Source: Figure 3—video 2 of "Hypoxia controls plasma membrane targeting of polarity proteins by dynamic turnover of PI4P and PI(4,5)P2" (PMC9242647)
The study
The authors image lipid sensors and a polarity protein in living Drosophila ovary follicle cells while oxygen is lowered and then restored, and test what the lipid kinases that make PI4P (PI4Ks) contribute.

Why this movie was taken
To compare wild-type and knockdown cells side by side in one mosaic follicular epithelium, imaged ex vivo by confocal microscopy. PI4K-3KD cells express RNAi against all three PI4Ks (PI4KIIα, fwd and PI4KIIIα) and are marked by RFP (magenta, of varying brightness); unmarked cells are wild type. PLC-PH::GFP (green) is a sensor that binds the lipid PI(4,5)P2 (PIP2). Left: merge; right: green alone. The chamber is flushed with 0.5% O2 (hypoxia), then with air (reoxygenation); the switch time is not stated. The printed clock (hr:min:sec) runs from 00:00:00 to 01:30:10. No scale bar is visible in the frames supplied.

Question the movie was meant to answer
How does the location of the PIP2 sensor behave over time in PI4K-3KD cells compared with wild-type neighbours during hypoxia and reoxygenation?

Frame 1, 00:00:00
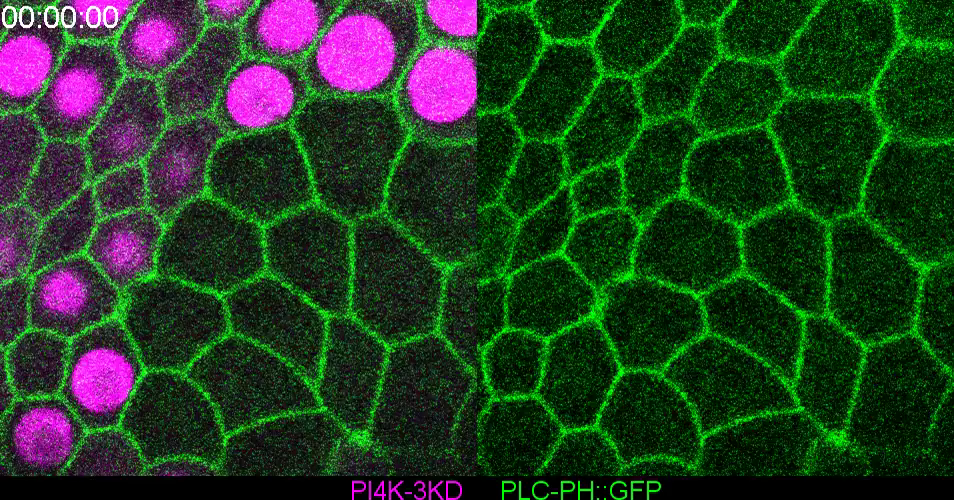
These follicle cells form a single-layered epithelium around the germline, and each has to keep replenishing the PIP2 in its plasma membrane. PI4Ks phosphorylate PI to PI4P and PIP5K converts that to PIP2, both steps using ATP, while phosphatases and phospholipase C remove it. In other work, PIP2's negative charge helps hold polybasic polarity proteins such as Lgl at the membrane. Low oxygen should reduce ATP and so test this balance; restoring air tests resynthesis. Cells depleted of all three PI4Ks should have less capacity to make the precursor, and wild-type neighbours share the same oxygen history.

At the start, both genotypes hold PIP2 at the plasma membrane: PLC-PH outlines nearly every cell and leaves the interior dim. The knockdown clone, marked by largely nuclear RFP, borders the wild-type cells, and contacts between two knockdown cells are on average as bright as wild-type ones. In a companion movie of the same knockdown with a PI4P sensor, the cells start with PI4P mainly in internal spots and little visible at the plasma membrane, so PIP2 seems to be held from a sparse precursor pool. Residual kinase activity or slow PIP2 turnover could explain this. RFP varies widely, so knockdown strength may too, although nuclear depth in the optical section also contributes. At mixed borders the two apposed membranes cannot be separated, so contacts within one genotype and cytosolic signal will be the clearest readouts.

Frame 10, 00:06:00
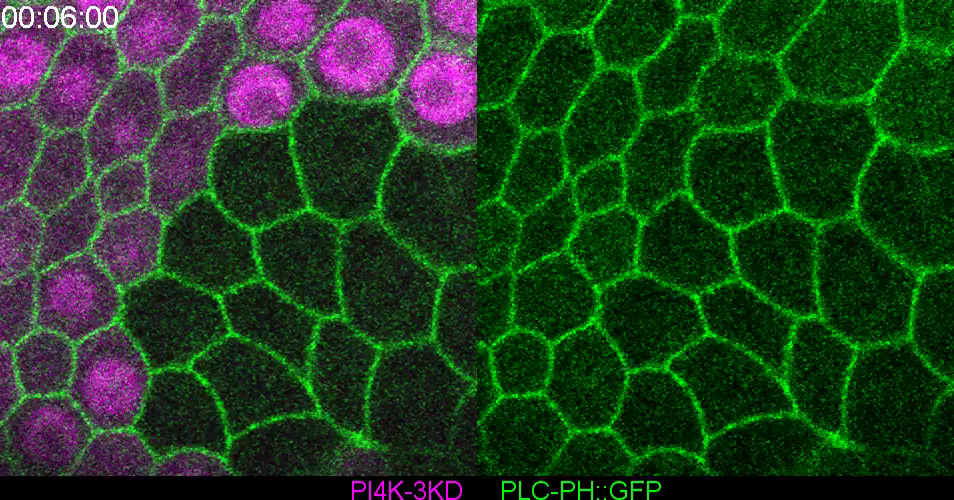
The knockdown cells are probably beginning to lose plasma-membrane PIP2 while their wild-type neighbours still hold most of theirs. By 6 minutes, contacts between knockdown cells have lost roughly a fifth to a quarter of their contrast, and PLC-PH forms a modest haze in their cytosol; wild-type cells keep strong outlines and dark interiors. Sensor moving from membrane to cytosol fits PIP2 breakdown outpacing its resupply, as expected if these cells have little PI4P-making capacity to spare when ATP falls. The effect is still small and partial.

The RFP marker gives a second clue: within about 2 minutes RFP is already rising in the knockdown cytoplasm, and it then drains from the nuclei, which bleaching alone would not do. If this RFP carries a nuclear-import signal, its steady leakage probably reflects failing import, which depends on RanGTP and therefore on cellular energy. That would mean energy stress has already begun, though wild-type cells lack this marker. Falling nuclear RFP is therefore not weakening knockdown.

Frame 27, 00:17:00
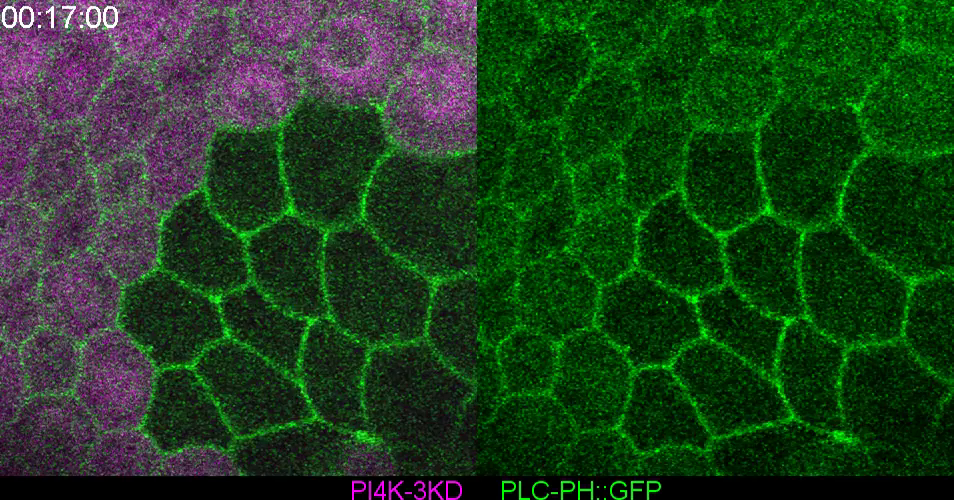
The knockdown cells have now lost most of their detectable plasma-membrane PIP2, while their wild-type neighbours, under the same low oxygen, still hold most of theirs. Contacts between knockdown cells are half gone by about 10 minutes and by 15–17 minutes are faint and broken. PLC-PH rises in the same cells' cytosol, so the sensor has been released rather than bleached or lost from focus. Wild-type contacts have also begun to weaken, down by roughly a quarter to a third, but remain continuous around fairly dark interiors. This supports the earlier suspicion of a shortfall in resupply: with little PI4P-making capacity, falling ATP probably lets PIP2 breakdown win sooner. PLC-made IP3, which also binds this PH domain, could contribute to the release.

The heavy loss stops at the clone edge, so the acceleration is cell-autonomous. Most mixed borders stay labelled, presumably by the wild-type membrane. Loss is uneven, with some knockdown cells still outlined, perhaps because they retain more kinase. RFP is now nearly even between nucleus and cytoplasm in some cells and only modestly nuclear in the rest, consistent with deepening energy stress.

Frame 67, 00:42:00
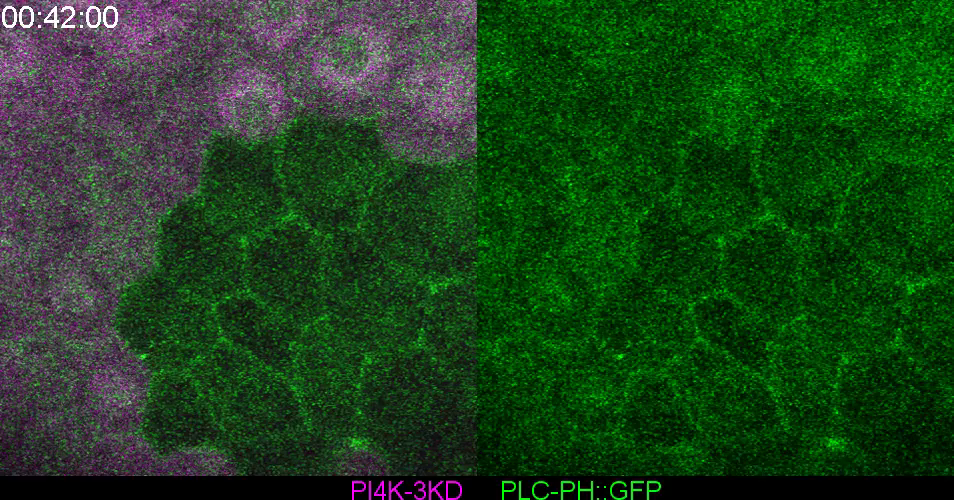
The wild-type cells are now losing plasma-membrane PIP2 too, so normal PI4K levels delayed the loss under low oxygen rather than preventing it. Their mutual contacts weaken steadily from about 10 minutes, reach half their starting contrast at about 21–23 minutes, and are broken traces by 42 minutes. PLC-PH rises in their once-dark cytosol over the same period while the clone edge stays sharp, so sensor release explains this better than bleaching or focus drift. Falling ATP has probably let breakdown overtake resupply here as well, about 12 minutes later than in the knockdown cells when judged at half loss, and some 20 minutes later when judged at near-complete loss.

Mixed borders fade before wild-type contacts, reaching half by about 16–17 minutes, in between the two genotypes. This fits one of their two membranes emptying early and the wild-type one carrying what remains, though that membrane might also lose PIP2 early. Wild-type cells vary: one small central cell keeps a darker interior, and label lingers at some cell corners, where several membranes meet. Nothing has recovered, so there is no sign of reoxygenation yet.

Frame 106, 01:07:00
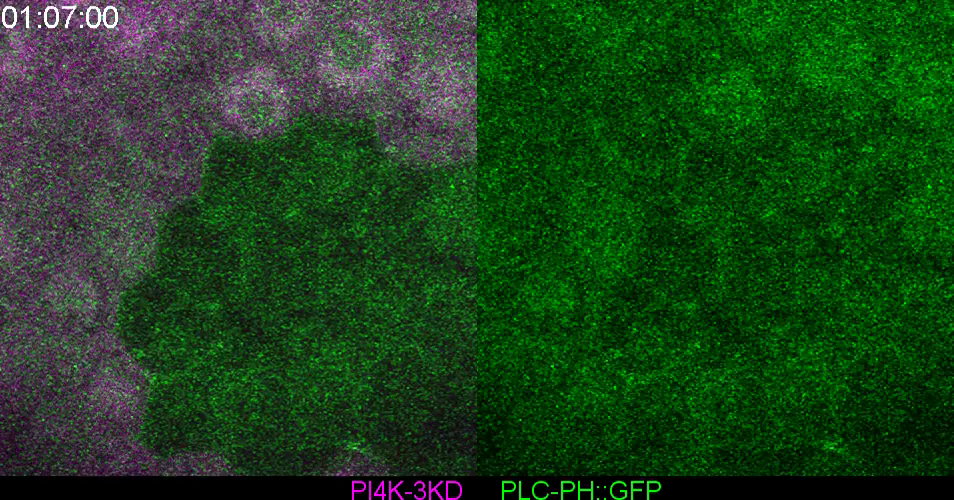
The wild-type cells have now lost almost all detectable plasma-membrane PIP2, so both genotypes end in the same depleted state. Their remaining contacts break up between 42 and 50 minutes. The small central cell that had kept a darker interior also fills with cytosolic PLC-PH, and by 55–58 minutes most outlines are gone, more than 20 minutes after those of the knockdown cells. PI4K dosage therefore seems to set how long PIP2 lasts under low oxygen, not whether it is lost. A streak persists where wild-type cells meet a small separate RFP-marked cell, and sensor binding has a detection floor, so PIP2 need not be zero.

Diffuse PLC-PH remains in both genotypes, and the clone edge barely moves, arguing against sensor destruction or tissue collapse. In the largest knockdown cells PLC-PH has become brighter in the nucleus than in the cytoplasm, so freed sensor enters nuclei. RFP stays low and nearly even: a faint nucleoplasmic ring remains slightly above the cytoplasm around a darker centre, probably the nucleolus. That is consistent with import still failing. No sustained recovery, and no sign of reoxygenation, is visible yet.

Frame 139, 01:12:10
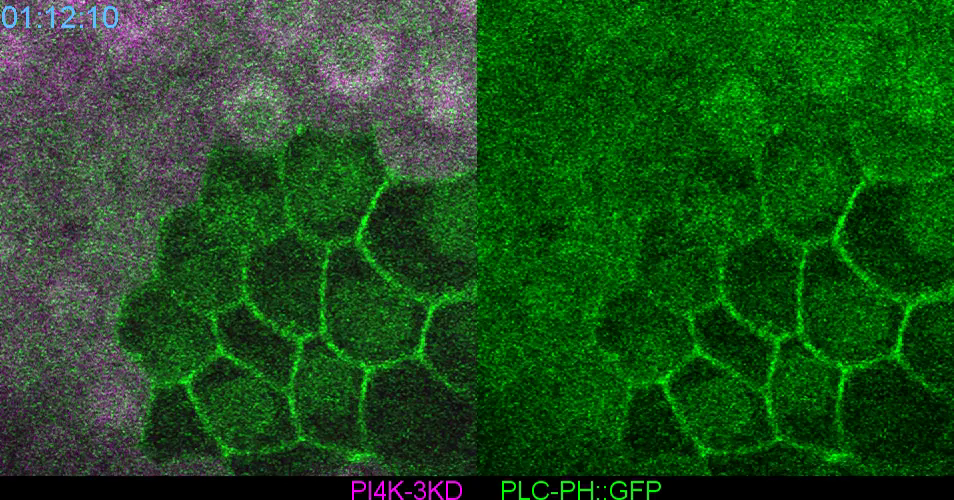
The wild-type cells are rapidly rebuilding plasma-membrane PIP2, while the knockdown cells still show none. The clock lettering has changed by 01:09:00, probably marking the switch to air, and from 01:09:20 diffuse PLC-PH brightens by roughly a tenth in both genotypes, without a matching rise in RFP and before any membrane is relabelled. That is not recruitment; it may reflect GFP responding to changed oxygen or pH, and suggests the tissue has sensed the switch. PLC-PH first returns to wild-type contacts far from the clone at about 01:10:40, then spreads cell by cell toward the clone edge, outlining most wild-type cells by 01:12:10. Loss took tens of minutes, but each contact refills in about one. Restored respiration has probably raised ATP, letting PI4Ks and PIP5K outpace breakdown; the knockdown cells' lag suggests PI4P synthesis limits recovery.

As membranes refill, the cytosol darkens, so existing sensor is being recaptured. Round central areas, probably nuclei, stay brighter, presumably because sensor must first exit through nuclear pores.

Wild-type cells at the clone edge lag and most mixed borders remain faint. A companion movie of wholly wild-type epithelium also recovers as a wave across the field, over several minutes, so knockdown neighbours are not needed to explain the lag; uneven oxygen arrival is likelier.

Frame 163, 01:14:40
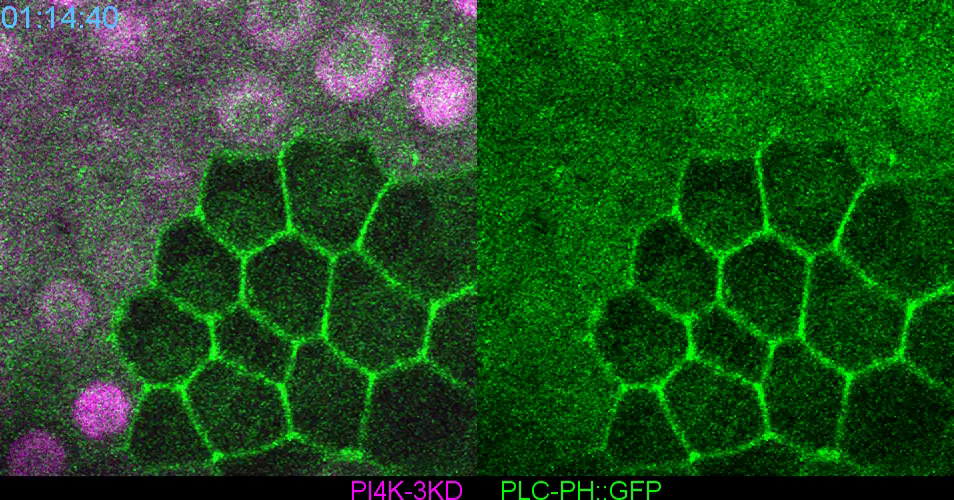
The wild-type cells have essentially finished rebuilding plasma-membrane PIP2, while the knockdown cells appear to regain energy without yet regaining PIP2. Wild-type cells at the clone edge catch up by about 01:13:20, so their lag was only a brief delay. Their cytosol darkens, and their round central areas then fade too, as expected if sensor leaves the nuclei more slowly. Mixed borders regain PLC-PH but stay fainter than wild-type contacts, consistent with one labelled membrane instead of two.

In the knockdown cells, RFP starts refilling some nuclei at about 01:13:00 and more by 01:14:40, at different rates. If the earlier import reading is right, RanGTP-dependent transport has restarted, so oxygen has reached these cells and ATP is recovering. Their contacts nonetheless remain unlabelled and their cytosol full of sensor. This argues against late oxygen arrival alone and strengthens the case that scarce PI4P synthesis limits their PIP2 recovery.

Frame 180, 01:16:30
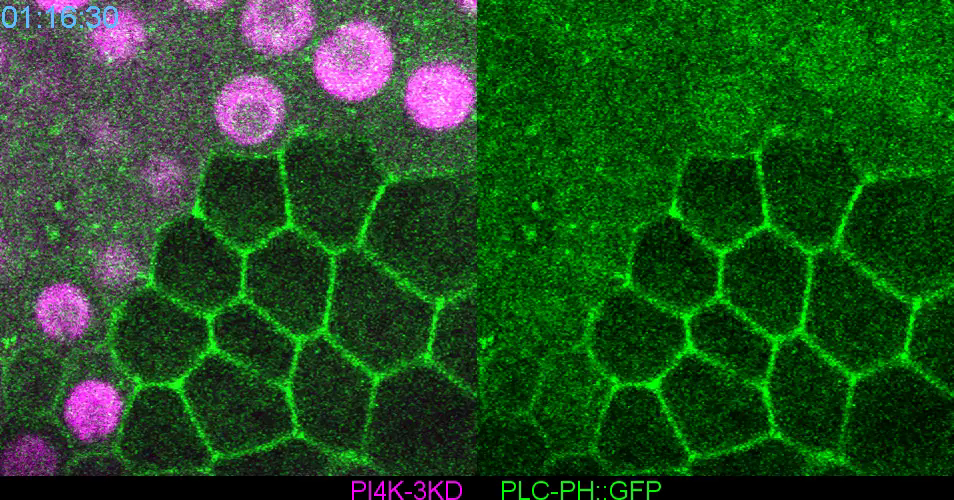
The first knockdown cells are now rebuilding plasma-membrane PIP2, about five minutes after their wild-type neighbours, whose contacts stay steadily labelled. Faint PLC-PH outlines appear between knockdown cells at one end of the clone at about 01:16:10 and are clearer by 01:16:30, while the cytosol there darkens, so sensor is being recaptured. Residual PI4K activity probably supplies enough PI4P once ATP returns, only more slowly. Most knockdown cells still lack outlines, but from about 01:15:30 small PLC-PH spots appear in several. These could be local membrane patches or internal vesicles; this view cannot tell.

RFP refills nearly all visible knockdown nuclei and drains from their cytoplasm, strengthening the reading that import has resumed. The dim centres in some are probably nucleoli that exclude it. Several nuclei are strongly refilled in cells still without membrane PIP2, so energy recovery precedes PIP2 recovery and does not alone set its timing; knockdown strength may explain the differences.

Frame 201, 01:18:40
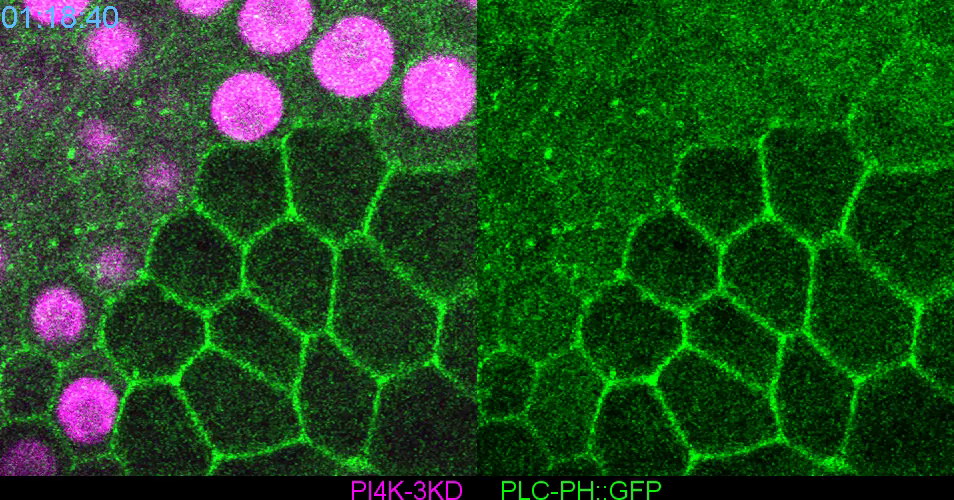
The knockdown cells are extending their PIP2 recovery, but slowly and unevenly, while wild-type contacts stay fully labelled. At the end of the clone that recovered first, PLC-PH outlines sharpen and cytosol darkens further. One of the darkest cells there shows no RFP nucleus in this plane, but RFP filled its cytoplasm during hypoxia, well above wild-type level, so it too is a knockdown cell; a strongly RFP-marked neighbour is also outlined. At the opposite end, a faint contact between knockdown cells emerges from about 01:17:40 and is clearer by 01:18:40. Most of the clone between them keeps diffuse sensor and more small spots, some in short rows. These could be patches rebuilding along contacts, or vesicles.

Cells with dim RFP nuclei still lack outlines while some brightly marked cells have them, so RFP level does not predict recovery order, though nuclear depth confounds it.

RFP import continues: cytoplasmic RFP falls and nuclei brighten. The dim nuclear centres become hard to see only as the brightest nuclei reach the display limit; the same centres stood out throughout hypoxia, so the nucleolus reading holds.

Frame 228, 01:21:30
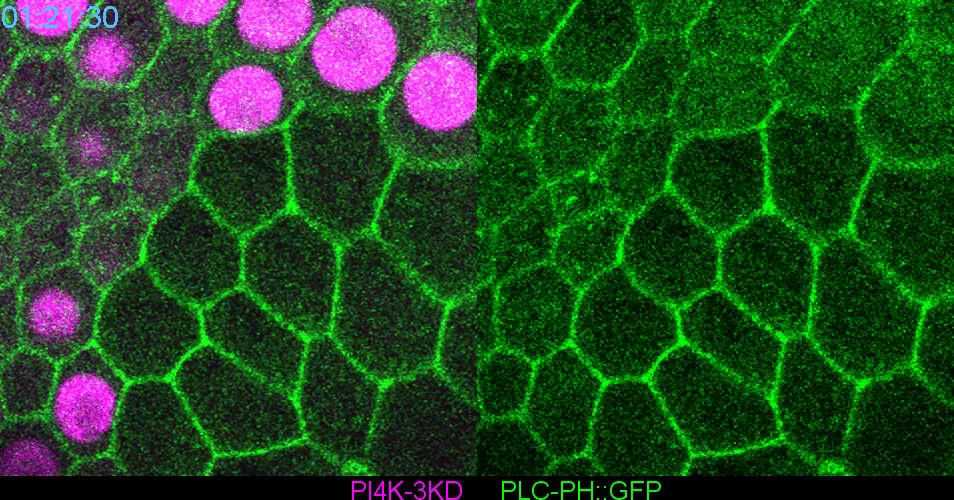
The knockdown cells are now rebuilding plasma-membrane PIP2 across most of the clone, roughly nine minutes after their wild-type neighbours, whose contacts stay steadily labelled. Faint PLC-PH contacts extend beyond the first recovered end at about 01:19:40. By 01:20:30 they outline cells at the opposite end, and by 01:21:30 most knockdown cells are outlined. Their cytosol darkens, most clearly in one RFP-marked cell now nearly as dark as wild type, so sensor is being recaptured. Residual PI4K activity therefore probably delays recovery rather than preventing it.

Many spots give way to continuous outlines, and some rows lie where contacts form, favouring membrane patches for those; a few remain inside cells and could be vesicles.

Cells with dim RFP nuclei now have outlines, while several of the brightest keep hazy cytosol and weak contacts. Stronger knockdown could explain that, but an early-recovering cell was also bright. Some dim nuclei fade, probably through a focus shift, which alone would not explain the cytosolic darkening.

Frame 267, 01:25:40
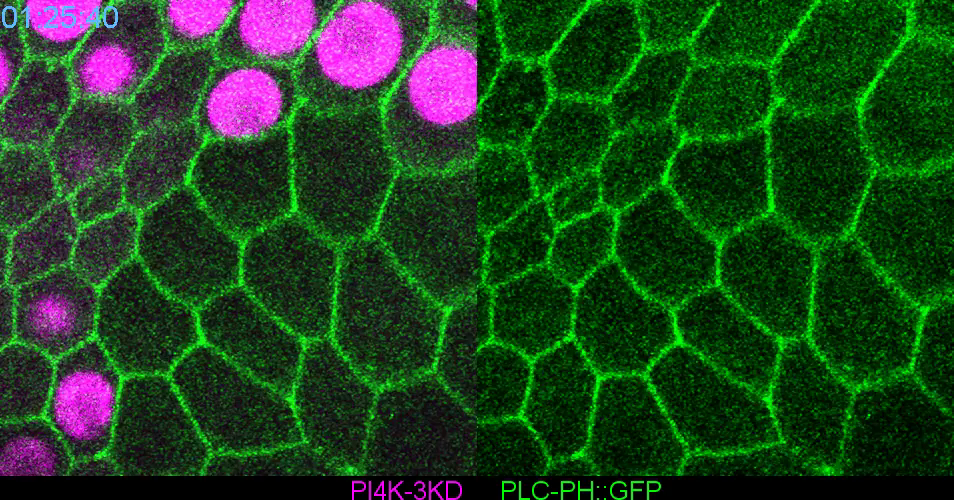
The knockdown cells have now rebuilt plasma-membrane PIP2 throughout the visible clone, about 12 minutes after their wild-type neighbours, so depleting the PI4Ks slows recovery without blocking it. Contacts between knockdown cells change from grainy, broken lines to continuous outlines, mostly between 01:22 and 01:25, while their cytosol darkens toward wild-type levels. Residual kinase has probably supplied enough PI4P over time for PIP5K to restore the pool.

Even the cells with the brightest RFP nuclei, which lagged at 01:21:30, are now outlined, though some keep a hazier cytosol, so their recapture of sensor is probably incomplete.

PLC-PH spots cluster around one small knockdown cell while its outline becomes continuous, and some remain inside it at 01:25:20, after the outline has formed. Spots left inside an outlined cell look more like vesicles than unfinished stretches of membrane; others may still have been patches filling in. In a companion movie with only PI4KIIIα depleted, similar spots appear inside knockdown cells before any outline.

Wild-type contacts persist but look slightly thinner. Some RFP nuclei fade as others brighten or enter view, so a focus shift probably contributes; small differences in contact brightness between genotypes are therefore unreliable.

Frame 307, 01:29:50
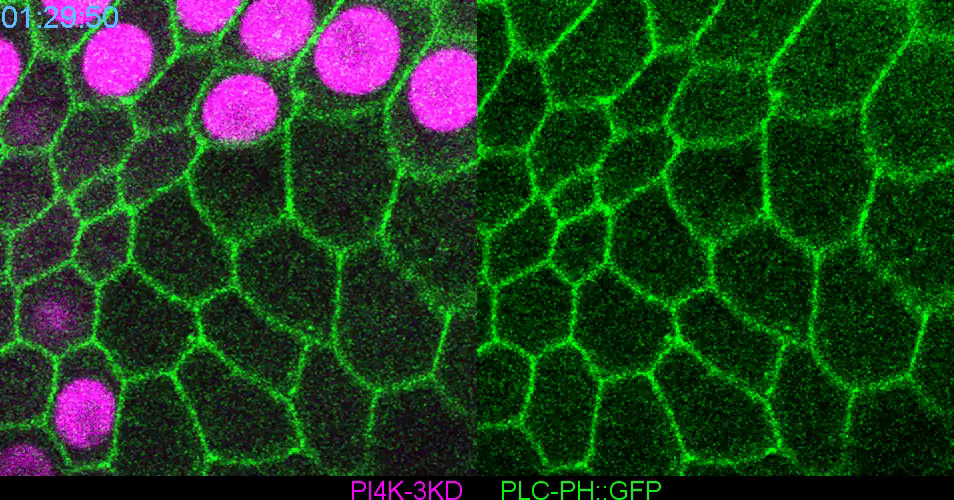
The knockdown cells are consolidating their plasma-membrane PIP2, and by the end of the movie the sensor sits in much the same place in both genotypes. Among the small knockdown cells, contacts become more continuous and the cytosol darkens further, mostly by about 01:28, while the last internal PLC-PH spots disappear. Sensor recapture is therefore nearly complete, although cells with the brightest RFP nuclei keep a slightly hazier cytosol. RFP stays nuclear, consistent with sustained import. Some wild-type contacts look grainier and one RFP nucleus enlarges, so focus is still drifting and matching contact brightness does not prove equal PIP2.

Across the movie, knockdown contacts reached half loss at about 10 minutes against 22 in wild type, and near-complete loss 20–25 minutes earlier. After air returned they reached half recovery 6–10 minutes later than wild-type contacts and full recovery up to about 12 minutes later. PI4K capacity thus seems to set how long PIP2 lasts in hypoxia and how fast it returns, probably through PI4P supply. The movie measures neither PI4P nor ATP, and cannot say which kinase matters most.

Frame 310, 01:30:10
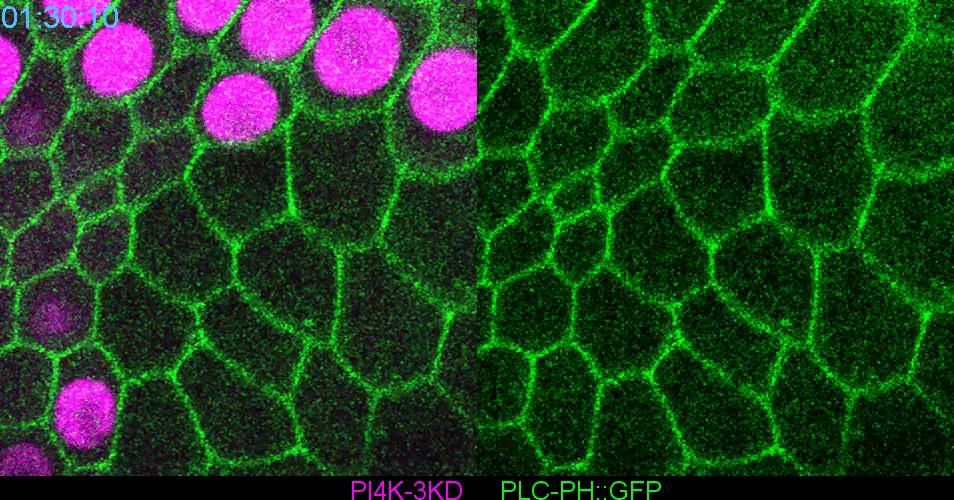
The follicle cells show no further change in these last 20 seconds: PLC-PH still outlines both knockdown and wild-type cells, their interiors stay mostly dark, and RFP remains in the knockdown nuclei. Some contacts look slightly broader and grainier, but this happens in both genotypes without a matching rise in cytosolic sensor, so focus or noise explains it better than renewed PIP2 loss.

Twenty seconds is short, yet wild-type contacts once refilled in about a minute, so the unchanged pattern suggests that PIP2 synthesis and breakdown are again close to balance in both genotypes. That balance need not mean equal turnover: the knockdown cells probably sustain their pool with less spare PI4P-making capacity, a difference that shows only when ATP is limiting or the pool must be rebuilt. A second round of hypoxia would test whether they still lose PIP2 first.

